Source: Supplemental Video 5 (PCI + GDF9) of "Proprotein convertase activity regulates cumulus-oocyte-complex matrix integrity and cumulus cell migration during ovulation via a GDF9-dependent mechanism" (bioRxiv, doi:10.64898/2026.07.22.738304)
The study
The authors culture mouse cumulus-oocyte complexes (COCs: an oocyte surrounded by cumulus cells) from CD-1 females primed with PMSG, and test what proprotein convertases, a family of protein-cutting enzymes, do in cumulus cells during in vitro maturation.

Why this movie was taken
It is one condition of an experiment combining a pan-proprotein convertase inhibitor (PCI, 10 µM) with recombinant mouse GDF9 (500 ng/mL), a TGF-β family ligand normally secreted by the oocyte. Every well shown has both. Brightfield time-lapse in an EmbryoScope+ incubator, with no fluorescent marker; one COC per round microwell. Seven wells (9 to 15) are laid out three per row, with well number and elapsed hours printed on each panel. The clock runs from 0.2 h to 16.0 h after the COCs were placed in the incubator; 71 frames, so about 13 to 14 min apart on average (the methods state 10-min image capture). No scale bar is shown.

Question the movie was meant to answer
How do the COCs and their cumulus cells look and behave over about 16 h of culture when the inhibitor and GDF9 are both present?

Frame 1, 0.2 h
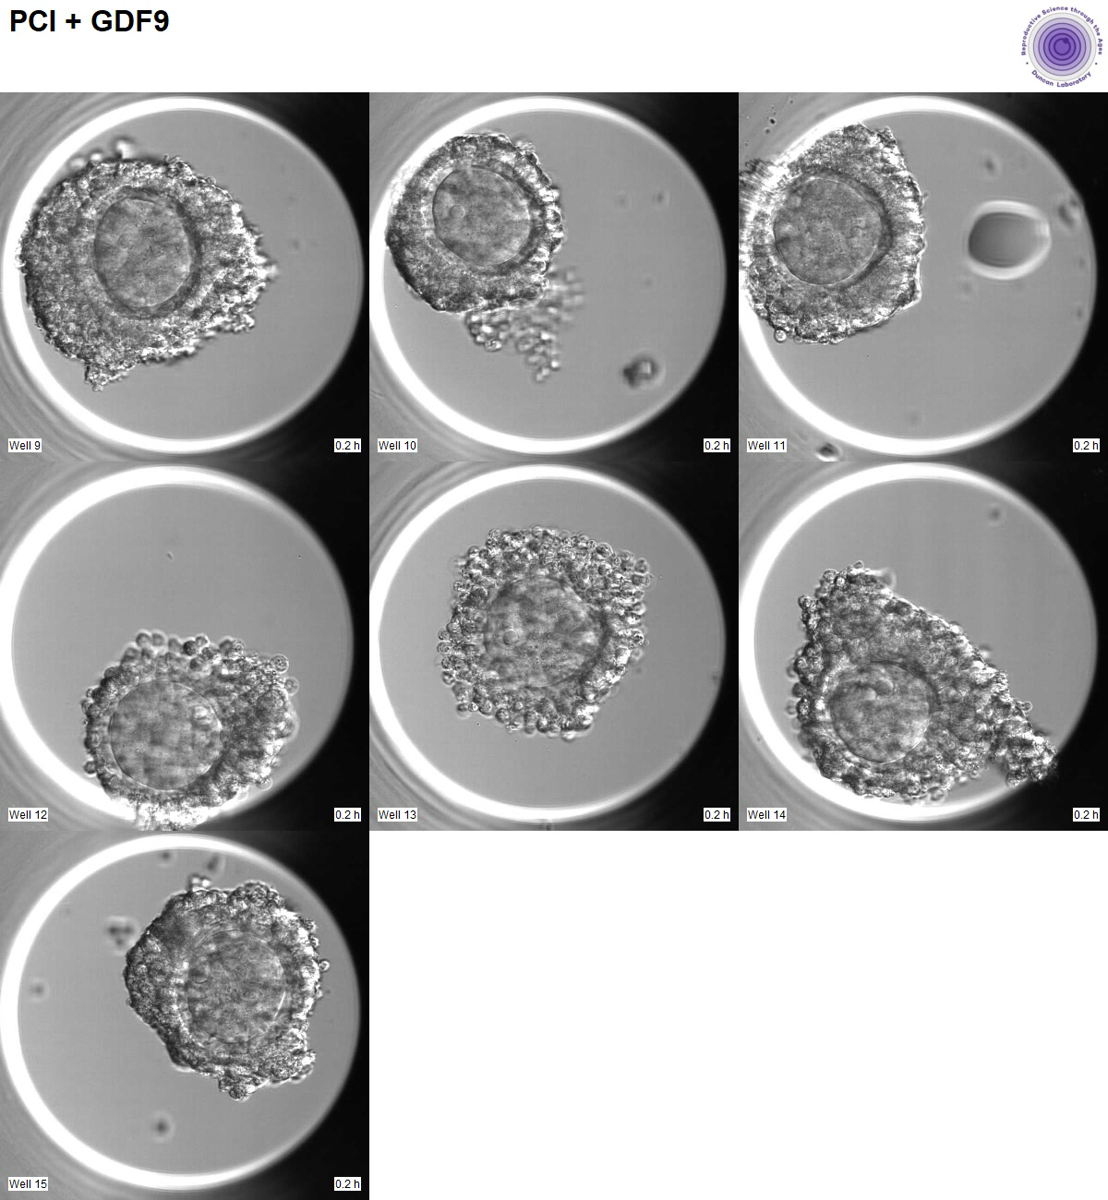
Each complex is a working partnership: a large oocyte inside its zona pellucida, wrapped in cumulus cells that, in COCs generally, reach it through fine projections ending in gap junctions. In the follicle, cGMP passed inward helps hold the oocyte in meiotic arrest, and removal from the follicle usually lets meiosis resume. In return the oocyte secretes GDF9, which, together with FSH or EGF-like signals, drives cumulus cells to make hyaluronan and its cross-linking proteins, so that the cell mass swells into a sticky matrix. Proprotein convertases such as furin cut many precursors, including pro-GDF9, as well as proteases and adhesion proteins. Adding GDF9 alongside the inhibitor therefore asks whether the ligand can support the cumulus cells when convertases are blocked, though this movie has no comparison condition.

At 0.2 h the COCs are essentially unexpanded. Cumulus cells pack tightly against the oocytes, most clearly in wells 9 and 11, where the zona separates the two. The complexes already differ: marginal cells are rounder and more individually distinct in wells 12 and 13, and a loose group trails from well 10, probably from collection and handling. The oocyte in well 10 holds a small round body, probably the nucleolus of an intact germinal vesicle, with fainter ones in wells 11, 13 and 15. These oocytes are therefore probably still arrested in prophase of meiosis I; in the others the nucleus cannot be made out.

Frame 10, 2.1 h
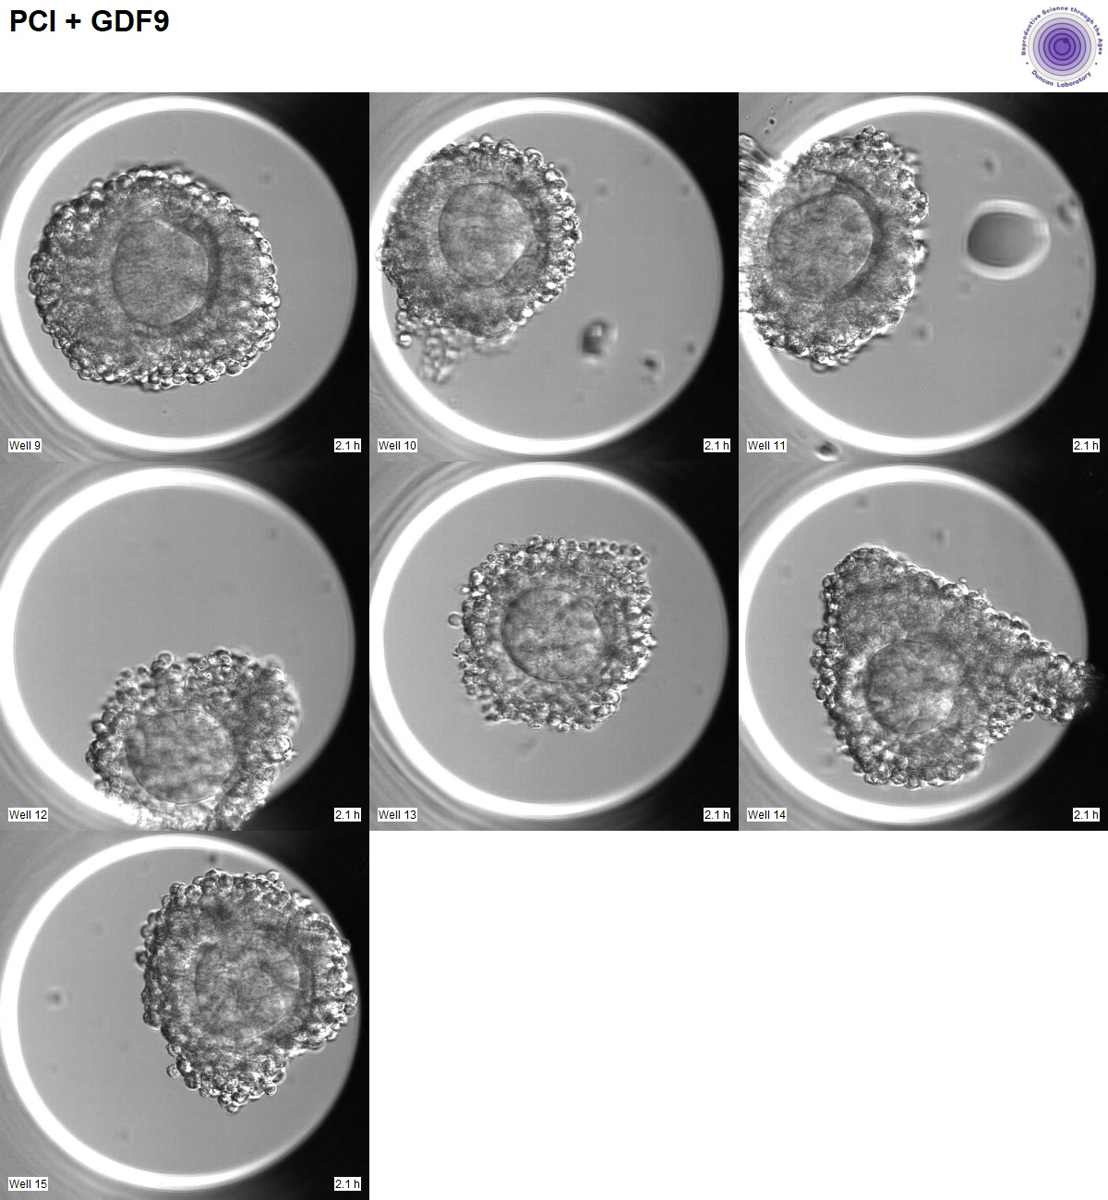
The oocytes are probably resuming meiosis while their cumulus cells tidy up, without clear matrix-driven swelling yet. The nucleolus-like body stays visible in wells 10 and 11 until about 0.8 h and in well 15 until about 0.5 h, then is lost by 1.0 h and does not return. That fits germinal vesicle breakdown after release from follicular arrest; denuded oocytes in the same study break down at about 1 h. The complexes turn and shift focus, however, so each loss alone could be optical.

In well 9, the ragged, pointed margin gradually becomes a smooth oval edged with distinct round cells, and its overall size barely changes. Marginal cells in wells 10, 11 and 15 also become more separate, approaching the look wells 12 and 13 had from the start. Cortical tension and cell-cell adhesion probably pull the surface smooth after the shear of collection, while outer cells shorten their contacts. Early loosening before expansion could look similar.

Wells 10 and 15 look slightly broader, but both turn, so this is weak evidence for growth. Well 10's loose group remains attached but looks shorter, and well 14 keeps its cellular tail. Little expansion is expected this soon: in mouse COCs generally, hyaluronan-synthesis genes must be induced first and swelling follows over hours. Two hours therefore cannot show whether GDF9 is working.

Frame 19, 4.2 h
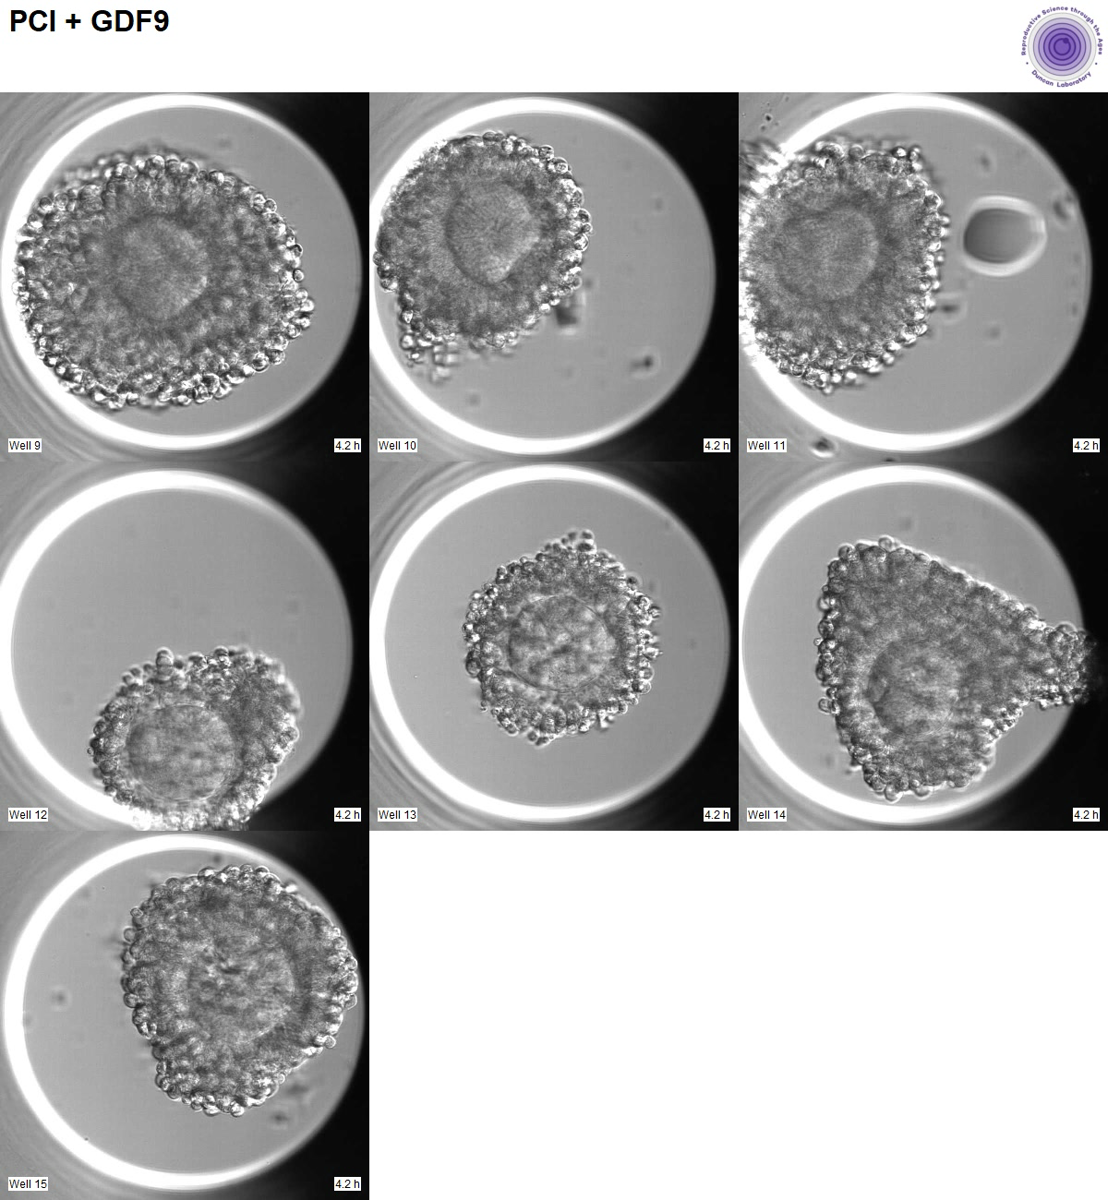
Cumulus expansion has now begun in several complexes, but not in all of them. Well 9 is the clearest: its cumulus mass grows steadily by about a fifth in width and somewhat less in height, while the oocyte does not enlarge. Individual cells now stand apart inside the mass as well as at its rim. Wells 11 and 15, and more modestly 10 and 14, also push their margins outward. The cells are probably extruding hyaluronan, which draws in water and spaces them apart. Two hours is too short for division to explain this growth, though slumping on the well floor could widen the outline.

In cumulus cells generally, GDF9 signals through SMAD2/3 to induce *Has2* and matrix-stabilizing genes, so the added ligand could contribute, but this movie cannot separate it from other signals. Wells 12 and 13, with thinner cumulus, do not expand yet; well 13 rounds off its corners and even tightens slightly, by about a twentieth in area. Having fewer or less healthy cumulus cells might delay their response. Oocyte outlines blur in wells 9, 11 and 14 as cells and matrix come between them and the focal plane, so meiosis cannot be followed further in these wells.

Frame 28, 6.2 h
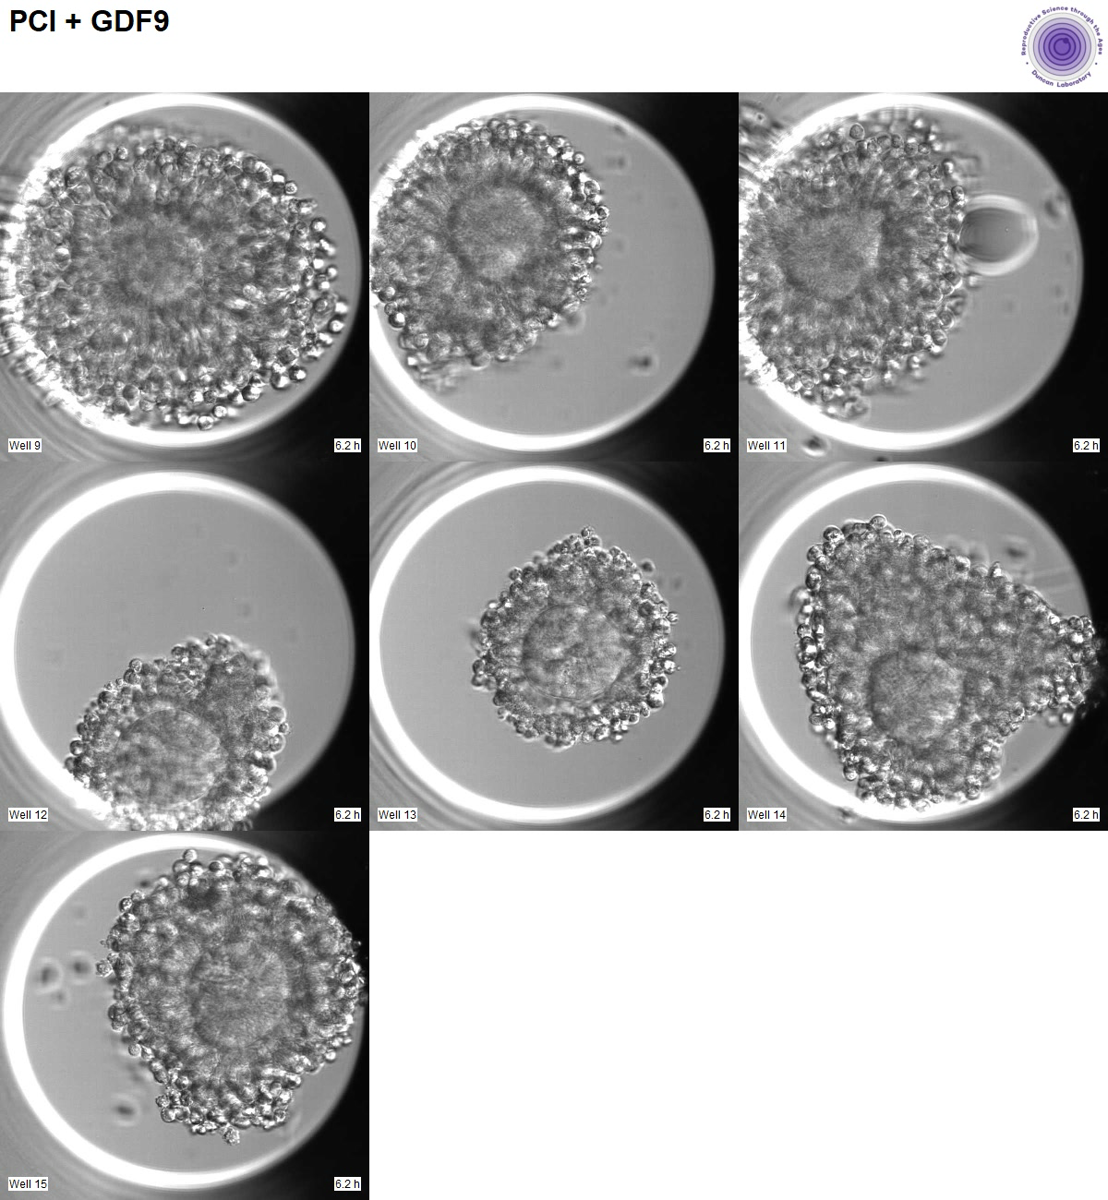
Expansion is continuing and spreading through the full depth of the larger complexes. Well 9 gains roughly another seventh in width and a fifth in height, and its cumulus cells now line up in radial rows, with clear gaps between them, around a still-compact zone next to the oocyte. Well 11 shows the same pattern. Hyaluronan is probably accumulating between the cells and pushing outer layers away while the innermost ones stay anchored to the zona. The wider gaps favour matrix swelling over simple slumping, though some flattening may add to it.

Wells 14 and 15 advance their margins more modestly but keep their shapes, including the tail in well 14, so the loosening cells still hold together. Well 10 also spreads. Wells 12 and 13 gain only a little.

Some cumulus cells can therefore expand with the inhibitor present; whether GDF9 enables this, or convertases are dispensable for this step, cannot be told here. No polar body is evident.

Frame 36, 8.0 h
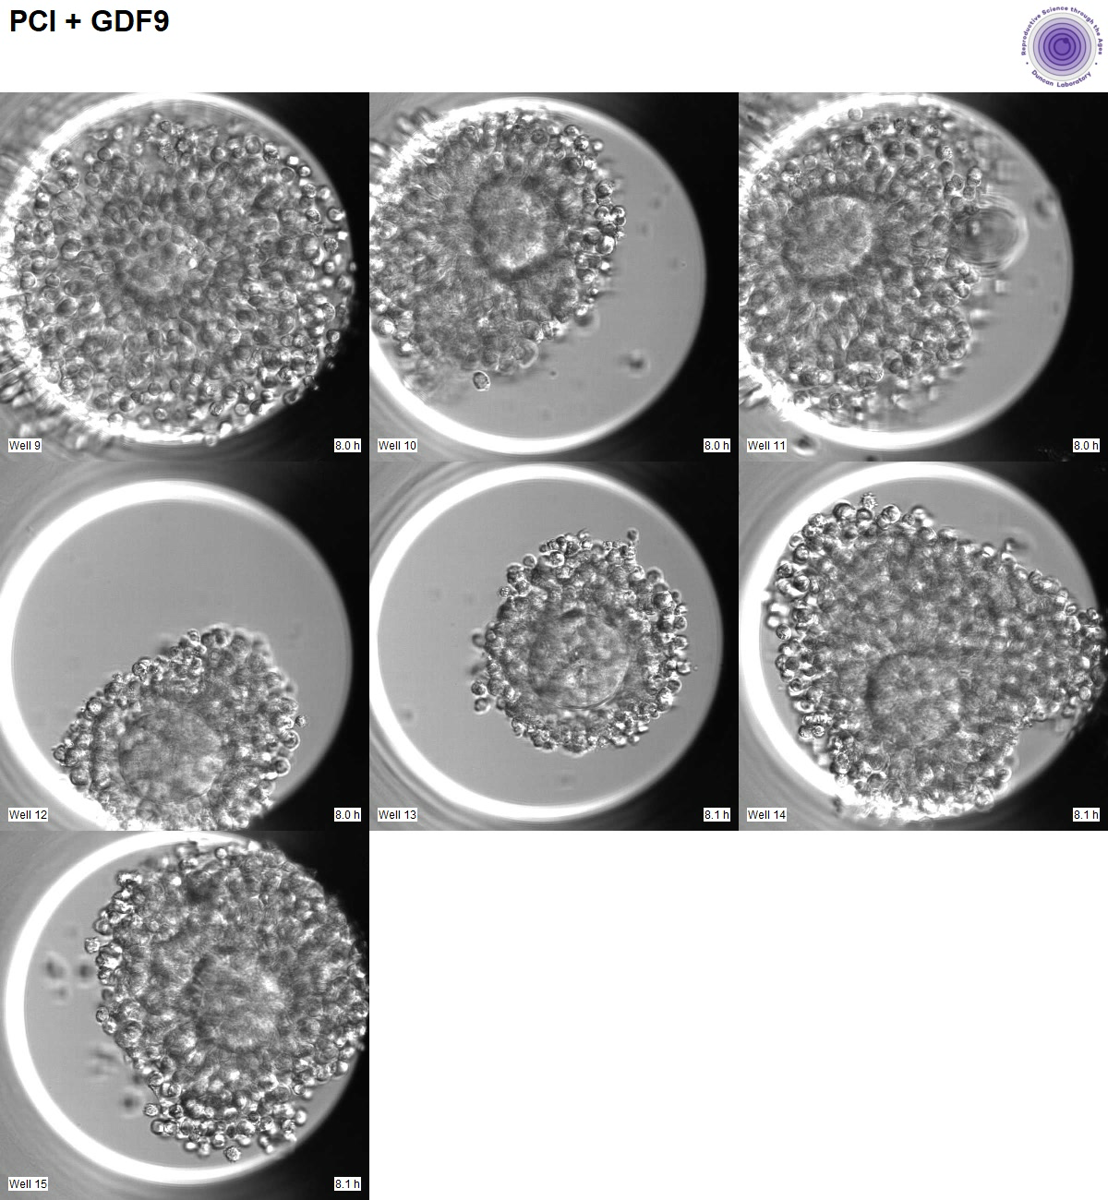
Matrix-driven expansion continues in all the larger complexes. Well 14 changes shape most clearly: its margin advances steadily on the side away from the tail, and the tissue at the base of the tail fills out, so the once narrow extension merges into a broader mass. Swelling between cells, probably from hyaluronan taking up water, would round out such a shape while the cells stay linked. Wells 10 and 15 keep pace, each gaining roughly a sixth in visible area, and one cell separates from the lower edge of well 10.

Well 9 has nearly filled its microwell, so the wall now limits its outline. Its cells keep spacing apart inside, appearing as scattered round bodies rather than neat rows, though a shifted focal plane may contribute. Well 11 spreads around and partly over the round body beside it, with elongated cells still radiating from a compact layer at the zona.

Thin-cumulus wells 12 and 13 lag, but they have now started: each gains about a tenth in area as cells around the rim round up and move apart. Their delay therefore looks like a slow or weak response rather than none. Oocytes in wells 10 and 11 look sharper, probably from refocusing as the complexes shift, but no polar body is evident.

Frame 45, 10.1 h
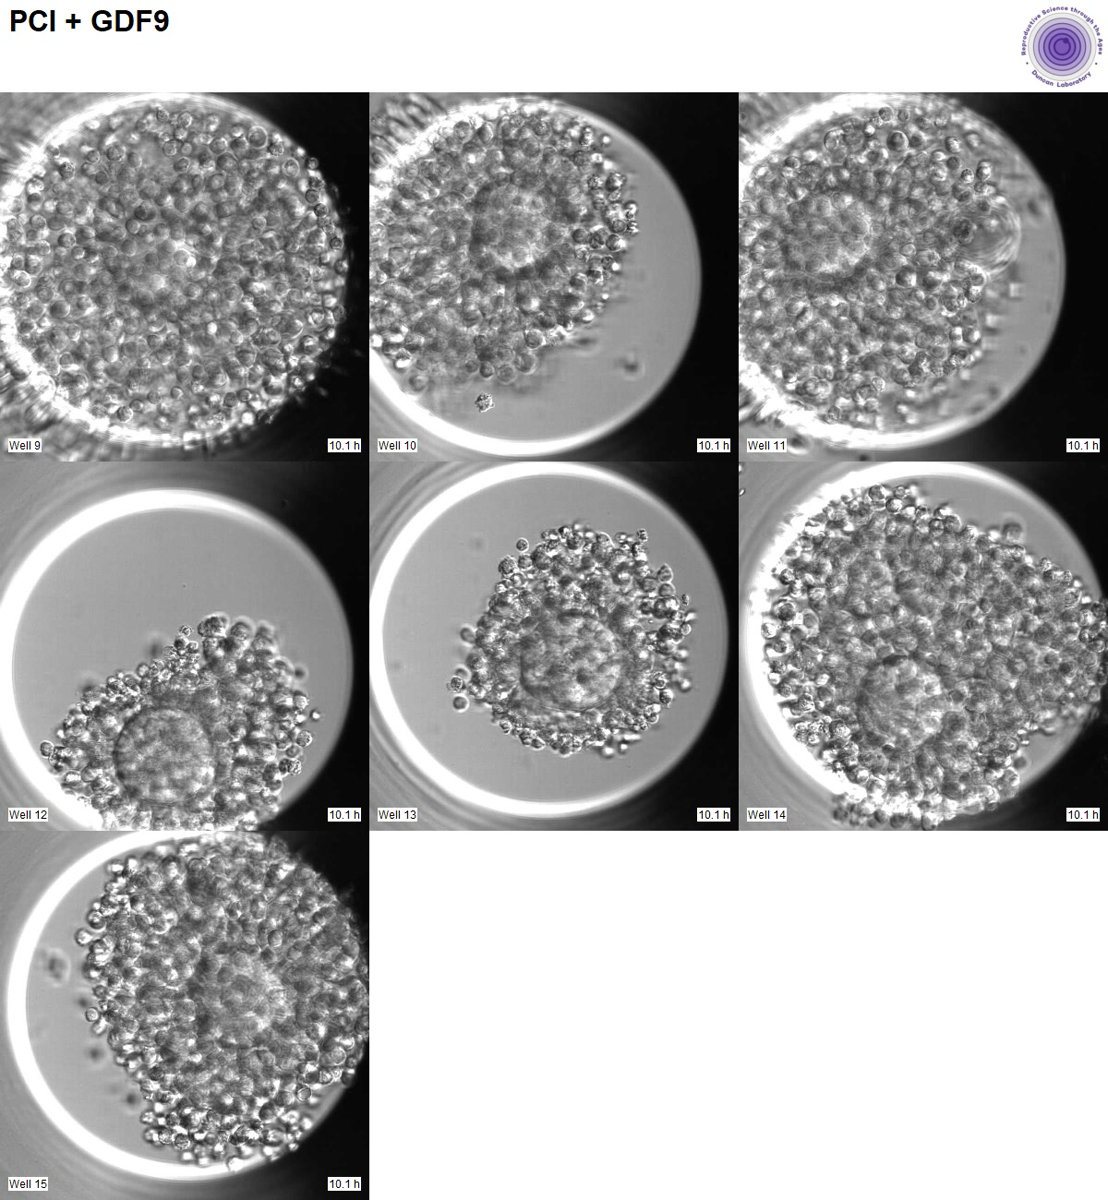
Expansion is now loosening the cumulus throughout the large complexes, although it is slowing where the microwell confines them. Well 14 changes most: its margin advances steadily until it meets the wall, and the notch beside the former tail fills, leaving one broad mass. In wells 9 and 11, rounder, separately visible cells increasingly replace the radial rows, and the compact layer around the oocyte is harder to distinguish. Matrix is probably accumulating deeper in the mass while cells retract their long contacts, though overlapping layers and focus could also hide the rows. The masses stay coherent, so the matrix still appears to hold the cells together.

Well 10 still gains about a tenth in area, well 15 less. Wells 12 and 13 also gain about a tenth, and well 13 widens by a similar fraction. Their rim cells separate into an uneven, knobbly edge while remaining attached, so these thin layers are expanding late, with matrix too faint to see or linking too few cells to give a smooth margin. The detached cell below well 10 turns rough-surfaced, possibly blebbing as it dies. The oocytes in wells 12 and 14 show sharper outlines, but no polar body can be identified.

